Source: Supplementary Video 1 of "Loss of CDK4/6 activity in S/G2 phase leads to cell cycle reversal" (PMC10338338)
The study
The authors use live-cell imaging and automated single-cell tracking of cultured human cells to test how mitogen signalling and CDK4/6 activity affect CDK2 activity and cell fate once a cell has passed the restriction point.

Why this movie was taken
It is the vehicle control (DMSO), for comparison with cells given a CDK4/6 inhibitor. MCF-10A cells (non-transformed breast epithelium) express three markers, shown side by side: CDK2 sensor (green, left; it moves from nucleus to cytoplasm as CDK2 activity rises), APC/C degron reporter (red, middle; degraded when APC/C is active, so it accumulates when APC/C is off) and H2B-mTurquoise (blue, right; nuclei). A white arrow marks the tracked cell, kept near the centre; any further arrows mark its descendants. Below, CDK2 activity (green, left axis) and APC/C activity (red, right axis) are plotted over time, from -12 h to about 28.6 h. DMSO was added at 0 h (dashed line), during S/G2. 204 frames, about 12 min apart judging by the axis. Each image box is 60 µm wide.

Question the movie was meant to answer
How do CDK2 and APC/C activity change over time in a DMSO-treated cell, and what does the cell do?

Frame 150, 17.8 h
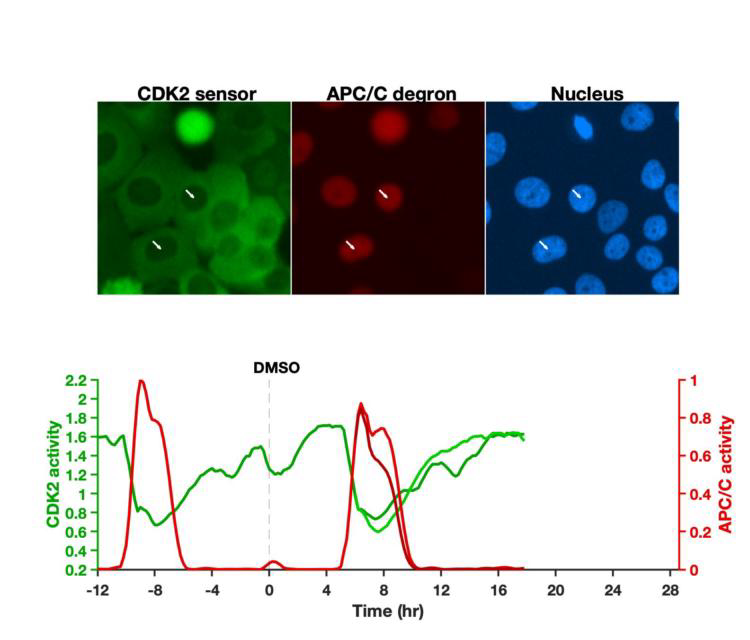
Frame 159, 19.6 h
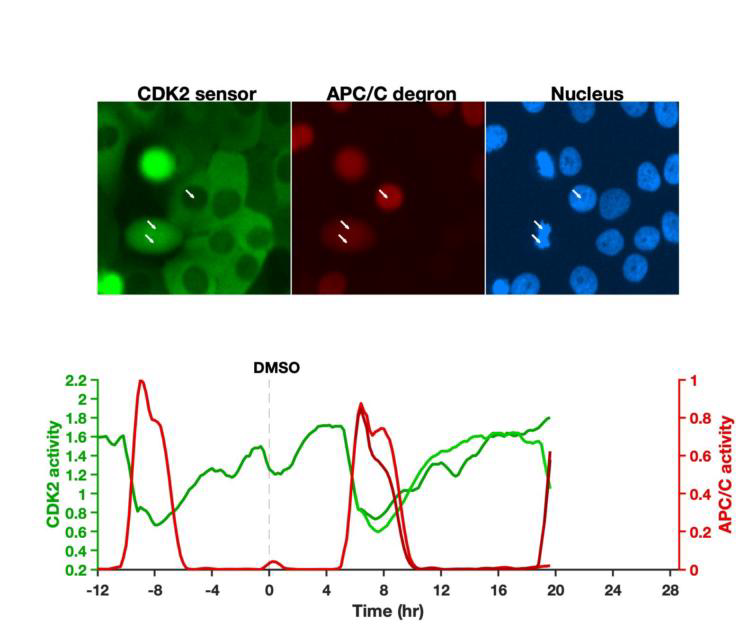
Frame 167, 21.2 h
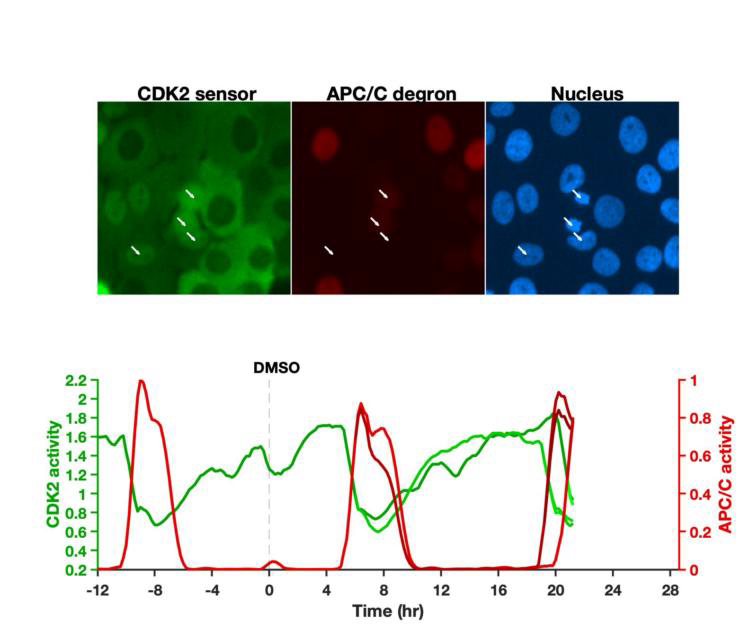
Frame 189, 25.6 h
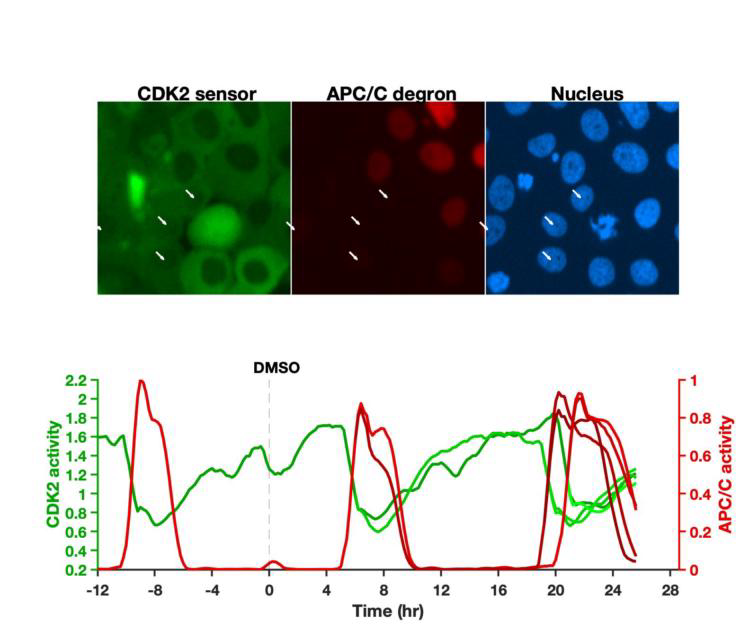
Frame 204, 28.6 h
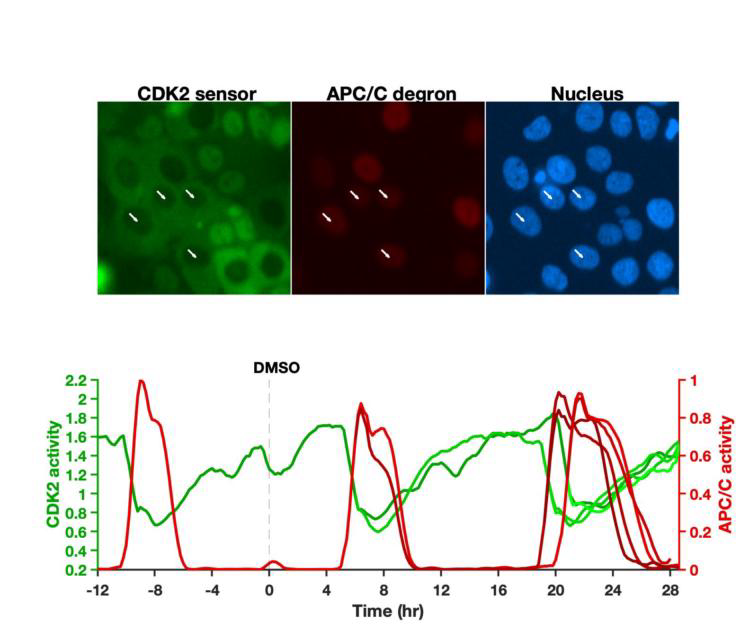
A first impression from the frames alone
A large cell with active CDK2 and no visible degron divides through a three-armed plate and leaves a third chromatin body. Seen: from about 17 h this nucleus is larger and dimmer in H2B than its neighbours. Earlier notes record sensor exclusion with no detectable degron. Its chromosomes are condensed at 25.6 h, form a three-armed figure at 26.0-26.2 h, and separate at 26.4 h with a small lagging mass. Two nuclei and a small extra body remain at 27.4-28.6 h. Condensation to separation takes about 0.8 h, against about 0.4 h in the tracked cells, close to the sampling limit. Known: extra centrosomes, often found with tetraploidy, can give multipolar spindles that delay and then satisfy the spindle checkpoint. Inference: the large nucleus suggests this cell was already tetraploid, so the defect may predate this mitosis. Nuclear size alone does not prove ploidy.

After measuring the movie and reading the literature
Untreated cell divides abnormally, leaving small extra nuclei
In an untreated culture, one bystander cell lined up its chromosomes in a three-armed shape and ended with two main nuclei plus small fragments; its own parent had divided evenly 13 hours earlier, and spontaneous errors of this kind are already known in this cell line.

One bystander cell in the DMSO film divides abnormally. Pole number and ploidy cannot be tested: there is no spindle marker, DNA dye or z-stack.

What is seen is clear. Chromosomes condense at 25.6 h, keep a three-armed shape for three frames, and part at 26.4 h into two main masses and a smaller one. Two nuclei, a third body and a small body between them remain at the end. The third body leaves the same plate and carries the same bright CDK2 sensor. It holds only about 6% of the H2B signal, at most about 13% allowing for unrecovered signal, and only two cell halves appear. The delay is one or two frames against five comparison divisions.

The first reader suspected earlier tetraploidy. The cell was born at 12.8 h from a bar-shaped plate, and its mother's H2B split evenly, 25.5k and 24.5k. Its H2B then rose 1.58-fold, like a tracked sister's, and stayed below other dividing cells. One measurement goes the other way: it outgrew its own sister, 39.4k against 34.8k and 784 against 629 pixels. The sister had not yet divided by the end. A failed division at its birth is therefore contradicted, but an inherited near-tetraploid lineage is not excluded.

The missing degron is probably not cell-cycle biology. Three of three related cells, including the mother in G2, read background red. The reporters came from separate viruses, so I infer a lineage without that reporter.

I favour a spontaneous multipolar mitosis with missegregation, at about 60%. A bipolar division with unaligned chromosomes is close behind, at about 33%. Video 3 shows why: a three-armed figure there became a bar within two frames. None of four other films repeats the full event, and few mitoses are visible, so frequency and drug effect are untestable.

The tracked lineage alone is plotted, and the text and review file searched do not mention such divisions. Most Extended Data figures stayed unopened because the calls ran out. The phenomenon is in print: untreated MCF10A cells make spontaneous tripolar mitoses at about 1-2%, with mostly surviving progeny (PMC13325660). The methods name p21-null cells as the default, but this film's genotype is not confirmed and any role of p21 is untested. This is a real but ordinary event in a single cell.

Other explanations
1) Bipolar mitosis with unaligned chromosomes or a tilted plate, leaving lagging chromatin and micronuclei (about 33%). For: two halves, small third body, the Video 3 comparator. Against: same three-armed shape in three frames until anaphase, where Video 3's resolved within two. Pole coalescence from a transient multipolar spindle (PMC2719800, abstract only) lies between this and the main reading.
2) Pre-existing tetraploidy, the first reader's inference. By failed division at this cell's birth: under 3% (1 of 1 birth was bipolar and even). By re-replication within its cycle: under 5% (H2B x1.58 equals a tracked sister), though it did exceed its own sister (39.4k versus 34.8k; 784 versus 629 px). Inherited from a near-tetraploid lineage: about 10%, untestable, since reporter level is not DNA content. This can coexist with the main reading.
3) Third body from another cell: under 3%; it leaves the same plate and carries the same bright sensor. A separate condensed, fragmenting cell lies further to the upper left (frames 185-204).
4) DMSO, light or reporter toxicity: not excluded.
5) Abnormal APC/C activity behind the missing degron: under 5%.

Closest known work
Nearest, opened: PMC13325660. Spontaneous tripolar mitosis in untreated MCF10A, about 1-2%; 99.4% of such cells survive >24 h; progeny polyploid or chromosomally variable; linked to chromosome 16 aneuploidy. Same line and kind of event. Left over here: only one cell's previous even division and an unequal third body.
PMC3208627 (opened): induced tetraploid cells, p53 defects raise multipolar mitosis. Differs: no failed cytokinesis seen here.
PMC2719800 (abstract only): multipolar poles coalesce and chromosomes missegregate.
PMC10936824 (abstract only): cyclin D1 overexpression raises extra poles in MCF10A.

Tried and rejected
First back-trace began at a wrong coordinate and followed the sister; redone, sister kept as a comparison. Condensed-chromatin H2B totals discarded for clipping. Sister values at 197-199 dropped (merged with border). H2B as a ploidy test: it recovered the mother's even split (99%), but cannot compare ploidy between lineages, so it does not exclude inherited tetraploidy. The delay as a distinguishing feature was dropped: only 1-2 frames in one cell. Other films were scanned by eye, so brief events may be missed.

